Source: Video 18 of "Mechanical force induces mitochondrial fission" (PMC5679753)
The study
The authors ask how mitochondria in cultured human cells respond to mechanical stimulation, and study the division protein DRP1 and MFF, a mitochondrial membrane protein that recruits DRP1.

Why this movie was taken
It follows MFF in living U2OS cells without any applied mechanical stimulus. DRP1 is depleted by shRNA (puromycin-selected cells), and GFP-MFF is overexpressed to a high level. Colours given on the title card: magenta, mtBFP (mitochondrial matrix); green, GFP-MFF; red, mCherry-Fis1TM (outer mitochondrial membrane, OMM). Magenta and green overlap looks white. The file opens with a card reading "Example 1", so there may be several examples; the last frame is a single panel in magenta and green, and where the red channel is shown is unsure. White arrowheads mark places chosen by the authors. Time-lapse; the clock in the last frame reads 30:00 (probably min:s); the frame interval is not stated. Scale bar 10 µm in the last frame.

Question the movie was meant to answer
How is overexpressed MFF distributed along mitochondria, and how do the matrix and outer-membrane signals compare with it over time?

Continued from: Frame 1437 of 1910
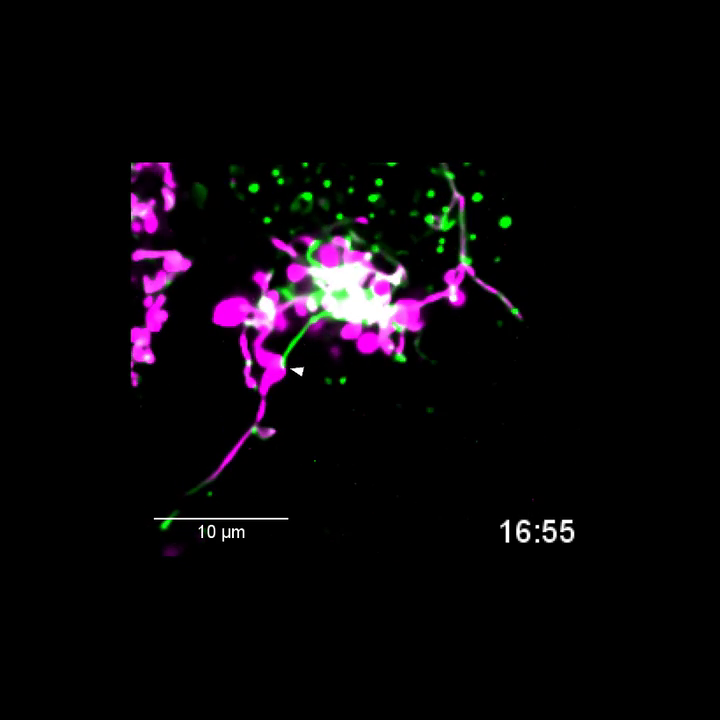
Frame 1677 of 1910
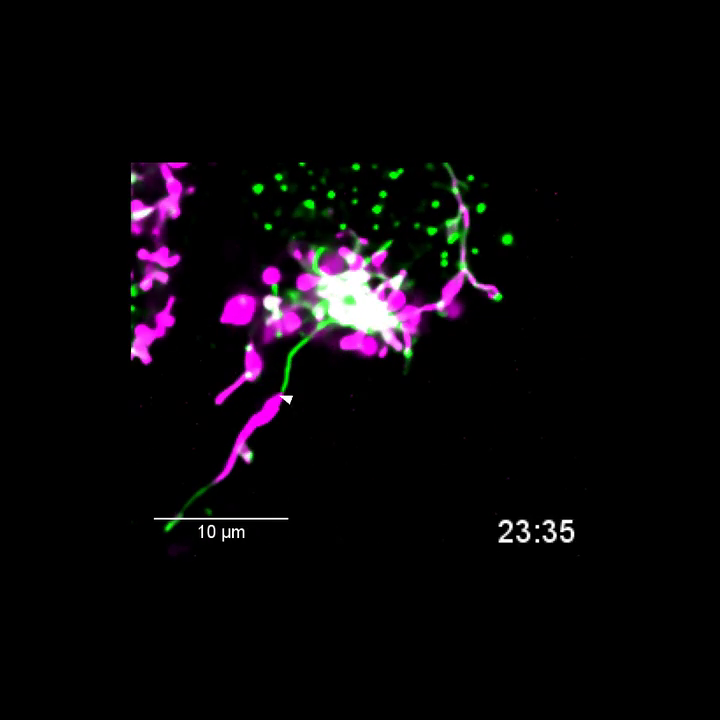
The mitochondrion at the arrowhead parts from its upper limb while the MFF-rich bridge holds. The pearled beads first merge into a smooth, matrix-filled tubule by 18:00. A neck narrows where limb, tubule and bridge meet; MFF brightens there at 20:33–20:47 and the limb is apart by 20:53. Its end touches the bridge again at about 21:13–21:27 and is free from 21:33. Scission by residual DRP1 at the edge of the MFF domain is plausible, and the MFF comes just before the parting, but tension or separation of touching tubules could look the same. From 21:40 the limb lies against its left neighbour, where both carry an MFF spot, and by 23:20 they form one matrix-filled body, so fusion is possible but unproven.

The bridge stretches from about 4.7 to 6 µm, mostly before 21:20, with little mtBFP, so losing one neighbour does not sever it. The lower branch's matrix-poor tip, about 3 µm long, meets by about 17:30 the MFF rod that had lain beyond it since the start of this example. The two then look like one 5 µm MFF thread, through contact or fusion, and matrix does not refill it.

The dim piece beside the lower tubule drifts clear from 18:00 to 21:13 and touches again from 21:20, so its earlier contact was probably not fusion.

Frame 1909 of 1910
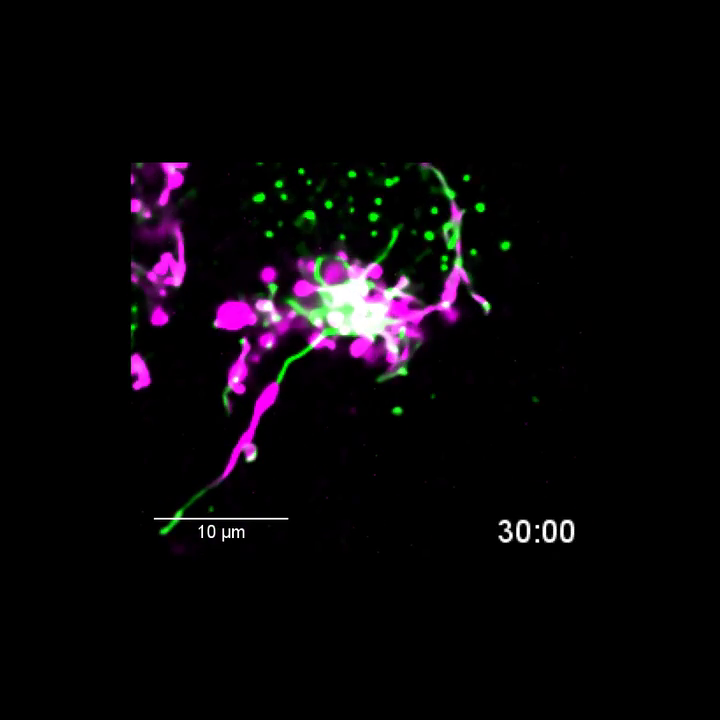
The mitochondria form a new matrix-poor MFF thread beside a retreating matrix-filled end. The body made where the freed limb met its neighbour has a matrix-filled tail about 3 µm long, which shortens from about 25:20 to a stub under 1 µm by 28:20. From 26:40, while that tail is still present, a faint MFF thread leaves the body beside it and swings downward, reaching about 2 µm; its tip gains weak mtBFP after about 29:30. The thread is therefore a separate branch rather than the emptied tail, probably narrow membrane pulled out with little matrix, as at the lower branch. Again an MFF-rich domain appears without visible division.

The marked bridge relaxes from about 6.5 µm at 24:00 to 5.6 µm and remains MFF-rich and apparently unbroken. Since its contact with the tubule returned at 04:13 it has survived more than 25 minutes of drift and stretching, so abundant MFF need not cause prompt scission, probably because DRP1 is scarce. The lower branch also keeps its matrix-poor tip joined to the MFF rod.

At the mass's lower margin a faint MFF extension reaches out, gains mtBFP by 27:55, then bends back, another reversible state. A separate MFF body nearby from 27:55 could be a released fragment or an arriving peroxisome; no release is seen.

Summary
Mitochondria enclose matrix within two membranes, and MFF recruits DRP1 from the cytosol to divide them. With DRP1 depleted and MFF abundant, these mitochondria clumped, swelled and formed long, matrix-poor connections, most of which persisted.

In Example 1, an MFF-rich bridge lengthened from about 3.3 to 5.6 µm and appeared intact at 14:50, while neighbouring matrix gathered into swellings and beads. In Example 2, one MFF-rich segment stretched from 3–4 to about 8 µm by 05:50, then moved inward with its tubule; at another marked site a gap opened at the segment's edge from about 07:30 and widened past 1 µm. In Example 3, a marked bridge lost visible contact with its mitochondrion from about 02:30 to 04:10, reattached, reached about 6.5 µm at 24:00, and still seemed continuous at 30:00. A limb parted beside it by 20:53, touched again briefly and was free from 21:33. A lower branch extended a matrix-poor tip from 13:00, which met an existing MFF rod near 17:30, and another MFF thread grew from 26:40.

Motors and tethers probably supplied tension. Scarce DRP1 probably explains why MFF-rich segments seldom divided; the few partings could be scission or separation of touching tubules.

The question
The movie answers partly. MFF is uneven: it forms spots, and continuous stretches on some thin segments where mtBFP is weak or absent. On those segments in Examples 1 and 2 (frames 97–365 and 457–725), Fis1TM is also weak, so MFF is enriched beyond the general outer-membrane marker. The domains last for minutes (frames 829–1909).

The match is not strict. Many matrix-poor tubules carry mainly Fis1TM, and some thin tubules retain matrix. Example 3 shows no Fis1TM, although swellings with little MFF still suggest enrichment. Saturated masses cannot be compared. MFF spots sat at the edge of a neck before it narrowed in Example 1, and MFF brightened at a junction just before the limb parted in Example 3, but a general order, and whether MFF causes constriction, remain unresolved.

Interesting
1. Matrix-poor tips arise by extension, and some fill with matrix (Example 3, before 01:00 and by 27:55). Pulling is known to draw out outer membrane without matrix (PMC10998583), and inner compartments can constrict without DRP1 (PMC5472732). Alternatively, dense MFF may narrow membrane itself: in a simulation from the same study (Video 21), crowded proteins gather in bands and narrow the tube beneath them. I am fairly sure of the shapes, unsure of the mechanism. Imaging an inner-membrane marker, correlative electron microscopy, disrupting microtubules or kinesin, and varying MFF level would test it.

2. In Example 2, round bodies roughly 2–4.5 µm wide carry Fis1TM without detectable mtBFP or MFF (frame 725). They could be lysosomes containing digested mitochondria, since mCherry survives acid better than GFP, or aggregates of the overexpressed anchor. Confidence is low. LAMP1 labelling, bafilomycin and a mitophagy reporter would help.

3. MFF dots over the presumed nuclear region lack mtBFP, and in Example 2 Fis1TM too. Peroxisomes are likely, since MFF is found there (PMC3798195), but DRP1 loss usually elongates them (PMC9221819) and these are mostly round. Residual DRP1 may suffice for them. Larger bodies in Example 1, up to 1.7 µm and holding Fis1TM, may instead be matrix-free mitochondrial membrane. Confidence is moderate. PMP70 or catalase labelling, and comparison with DRP1 knockout cells, would decide.

